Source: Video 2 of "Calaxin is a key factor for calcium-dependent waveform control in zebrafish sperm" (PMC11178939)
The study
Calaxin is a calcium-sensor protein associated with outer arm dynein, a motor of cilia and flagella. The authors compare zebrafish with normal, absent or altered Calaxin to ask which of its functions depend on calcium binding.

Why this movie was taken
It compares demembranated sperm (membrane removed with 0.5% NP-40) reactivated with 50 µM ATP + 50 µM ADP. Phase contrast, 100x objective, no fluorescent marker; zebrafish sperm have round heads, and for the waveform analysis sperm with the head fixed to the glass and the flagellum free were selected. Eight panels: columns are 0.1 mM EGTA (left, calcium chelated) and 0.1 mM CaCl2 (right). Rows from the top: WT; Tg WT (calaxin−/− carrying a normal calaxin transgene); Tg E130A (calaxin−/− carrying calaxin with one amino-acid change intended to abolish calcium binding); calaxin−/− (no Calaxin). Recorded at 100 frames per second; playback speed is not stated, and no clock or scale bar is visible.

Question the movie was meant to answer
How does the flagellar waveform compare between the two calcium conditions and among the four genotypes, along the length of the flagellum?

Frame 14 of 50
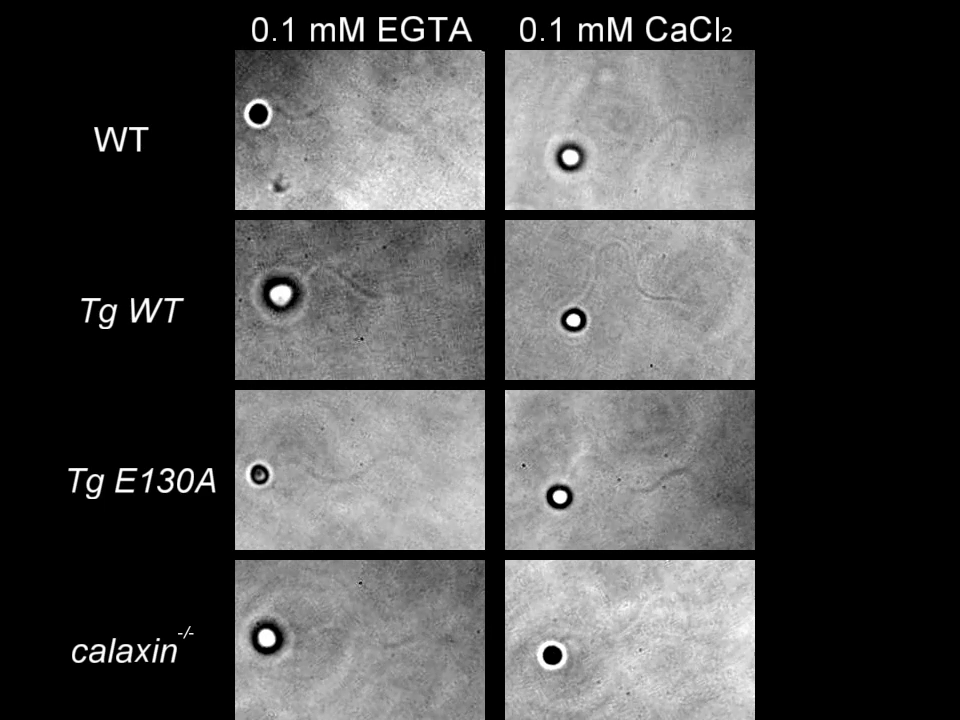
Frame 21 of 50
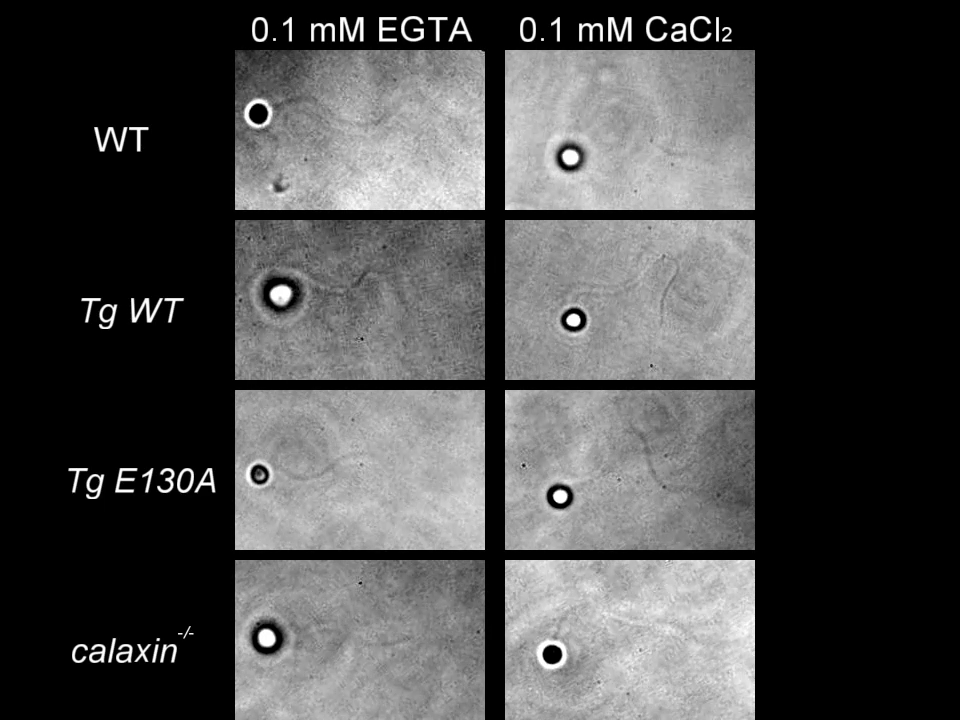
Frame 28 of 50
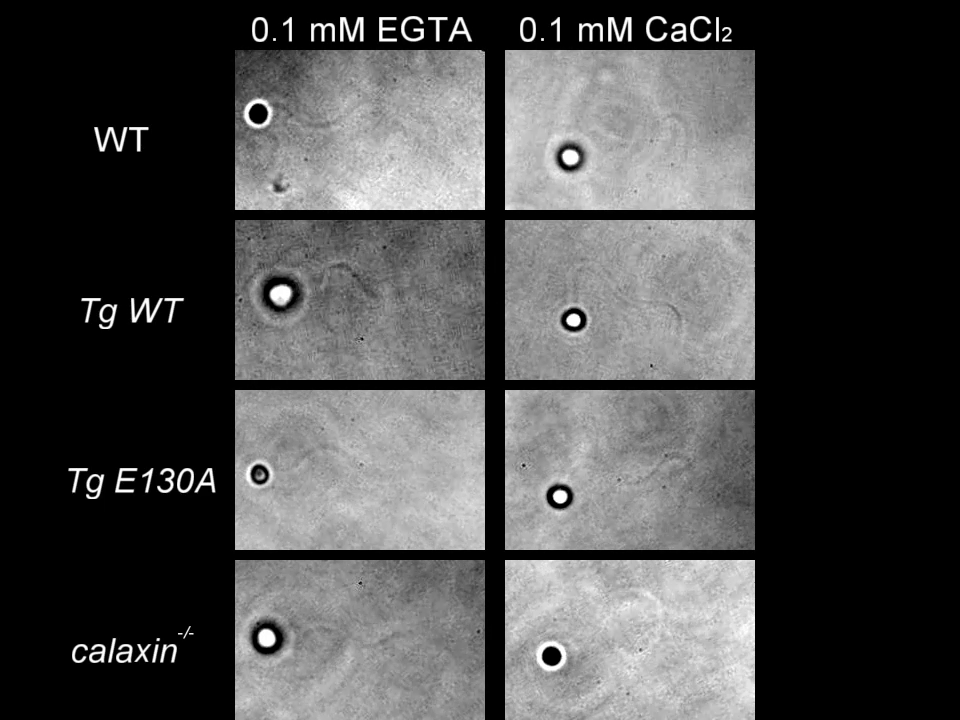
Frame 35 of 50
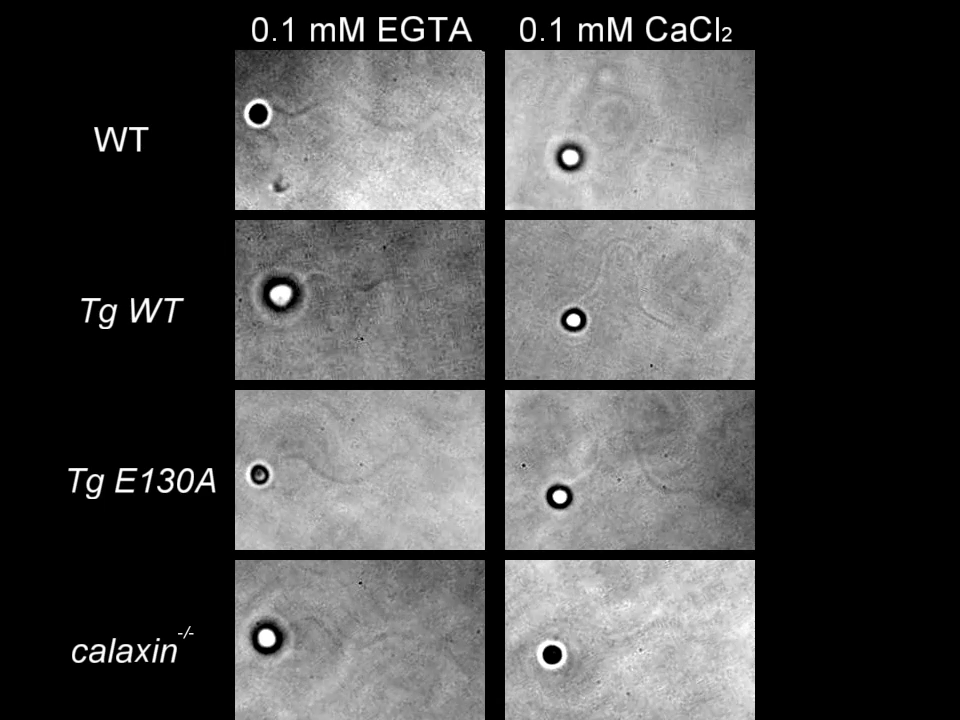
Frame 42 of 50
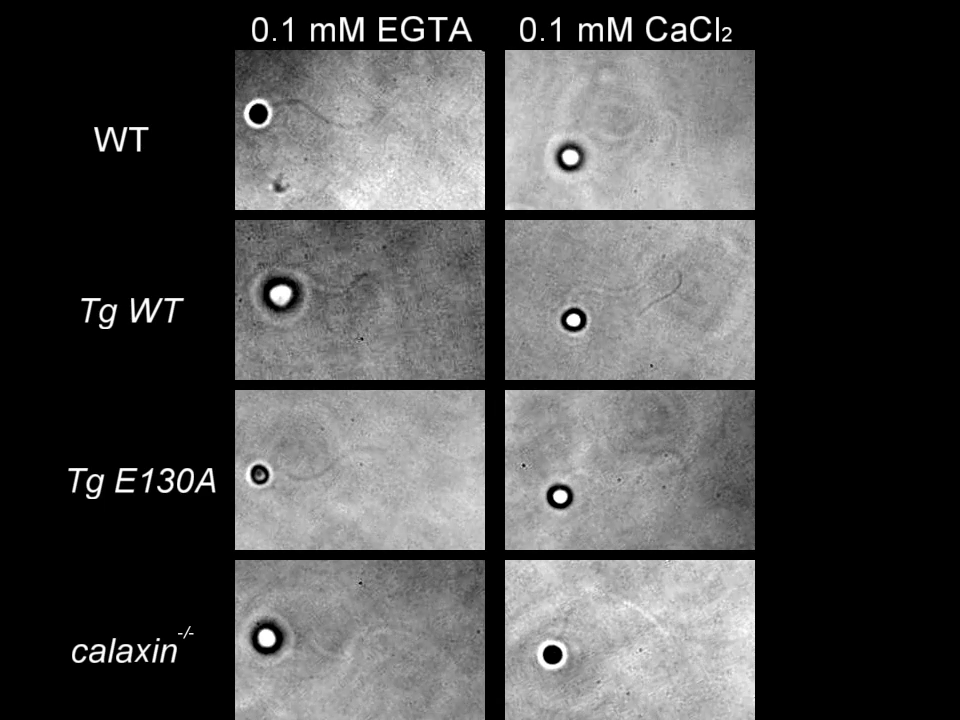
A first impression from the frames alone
The flagellum without Calaxin closes into a distal ring that tightens as it travels. The outer flagellum rolls into a ring turning through about 290–330° (around frames 11–12, 29 and 47). The ring becomes smaller toward the tip instead of opening, with reverse bending seen only nearer the head. It repeats every 17–18 frames, so it is a stable beat phase and not a damaged tip. Elastic recoil alone should open a bend, so tightening suggests continued one-sided sliding. Earlier zebrafish work reports distal loss of outer arms in this mutant (PMC10139691). Unopposed inner arms are a possible cause, but dynein is not visible here.

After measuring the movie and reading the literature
Mutant sperm tail closes into a shrinking loop
In the one calcium-treated sperm shown without Calaxin, the outer tail stays curved one way and closes into a loop once per beat, mostly because a reverse bend from the head squeezes it from the near side; the source paper already plots this curved, poorly beating outer part.

Untested first: no dynein is visible in this movie and this mutant was not treated with vanadate, so the cause cannot be decided from it. Only one calaxin−/− sperm in calcium is shown.

Sperm lacking Calaxin lose outer dynein arms from a variable outer stretch of the tail but keep the inner arm protein Dnah2. The first reader saw the outer tail roll into a ring in calcium and tighten as it travelled.

The ring is real in 1 of 1 sperm and 3 of 3 filmed closures. One-sided turning reaches 302-309° at frames 28-30, 284-310° at 45-48 and 288-289° at 10-11. It recurs every 18 frames, and loop radius falls from about 34 to 20 pixels.

The ring mostly tightens on its head side. In the second cycle the stretch 100-150 pixels from the head goes from 34 to 149°; in the third, 62 to 143°. A reverse bend from the head shortens the loop, and the sharpest point moves only from 123 to 141 pixels. The stretch 150-175 pixels follows late, 34 to 67°. The stretch 175-195 pixels has no rising trend in cycle 2. My first version said that the outer quarter is constant. That was too strong: last-50-pixel turning rises from about 110 to 136° in cycle 2 and 92 to about 122° in cycle 3, and shortening the trace by 20 pixels gives 69 to 161°. The outer part changes less than the middle, but is not shown to be static.

Controls are one sperm each, three coarsely traced frames. None reached the mutant's arc, but Tg WT came close at one phase, with 257° net turning and 120° at its tip. At other phases its tip bends the other way. What distinguishes the mutant is that its outer bend persists.

The source already reports the essential result. Fig 3D plots two such sperm, both with a highly curved, inactive distal region. A Results section relates it to missing outer arms and proposes calcium-dependent inner-arm action. armc4 mutants, lacking all outer arms, curve more in calcium and relax in vanadate (Video 3). The reader's inner-arm idea is therefore the authors' own; continuing sliding as the loop tightens is neither needed for most of the change nor excluded.

PMC10139691 reports distal outer-arm loss and disturbed distal propagation in swimming sperm. PMC10061002 reports bends failing to reach the tip in drug-treated Ciona sperm.

Verdict: a real repeating shape, already published; what remains is a minor detail from one flagellum.

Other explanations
(a) Continuing active one-sided sliding in the outer part while the loop tightens (first reader), about 18%: fits the late rise in 150-175 px and last-50 px turn; against it, most tightening is at 100-150 px and 175-195 px shows no increasing trend. Sliding forces cannot be read from shape, so it is not excluded; steady inner-arm tension is compatible with both accounts. (b) Purely elastic or set curvature without dynein activity, about 4%: armc4−/− curves relax in vanadate, but that was not tested in this mutant. (c) Out-of-plane looping seen in projection, about 3%: contrast changes along the tail and the loop crosses its stem; traced length 200-222 px over frames 23-35 argues against strong foreshortening, though the roughly 10% drop at frames 32-34 could hide some tip. (d) Noise, splice or frozen frames: unlikely.

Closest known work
Nearest: PMC11178939 (opened; the source): same preparation, same curved poorly beating outer part, same inner-arm explanation. Left over: only the description of where within the loop curvature rises during one beat. PMC10139691 (opened): free-swimming calaxin−/− zebrafish sperm lose distal outer arms and distal shear-angle slope; no calcium-induced coil in passages read. PMC10061002 (opened): Ciona sperm at high calcium with repaglinide form a bend that does not reach the tip and no reverse bend; different species, drug and place. PMC4924999 (not opened, search only): curvature-control theory.

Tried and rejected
My first claim that the outer quarter keeps a constant turn was tested on the other cycles and with shortened tips and was narrowed, because it failed in part. My by-eye control range of 140-170° was replaced by coarse hand traces: largest net clockwise turn 144-177° (WT, 3 frames), 164-257° (Tg WT, 3 frames), 165-189° (E130A, 3 frames), 1 sperm each. Tg WT frame 26 is a counterexample to size alone: net 257° and 120° in its last 50 px, as curved as the mutant tip. In Tg WT frames 20 and 34 the last 50 px turn the other way (−45, −13°), so the difference is persistence of the bend. These control turns are net, across bends, not single arcs. calaxin−/− EGTA was judged by eye. A check was mis-cropped. Autocorrelation in other panels (r 0.21-0.47) was too weak to compare beat rates.

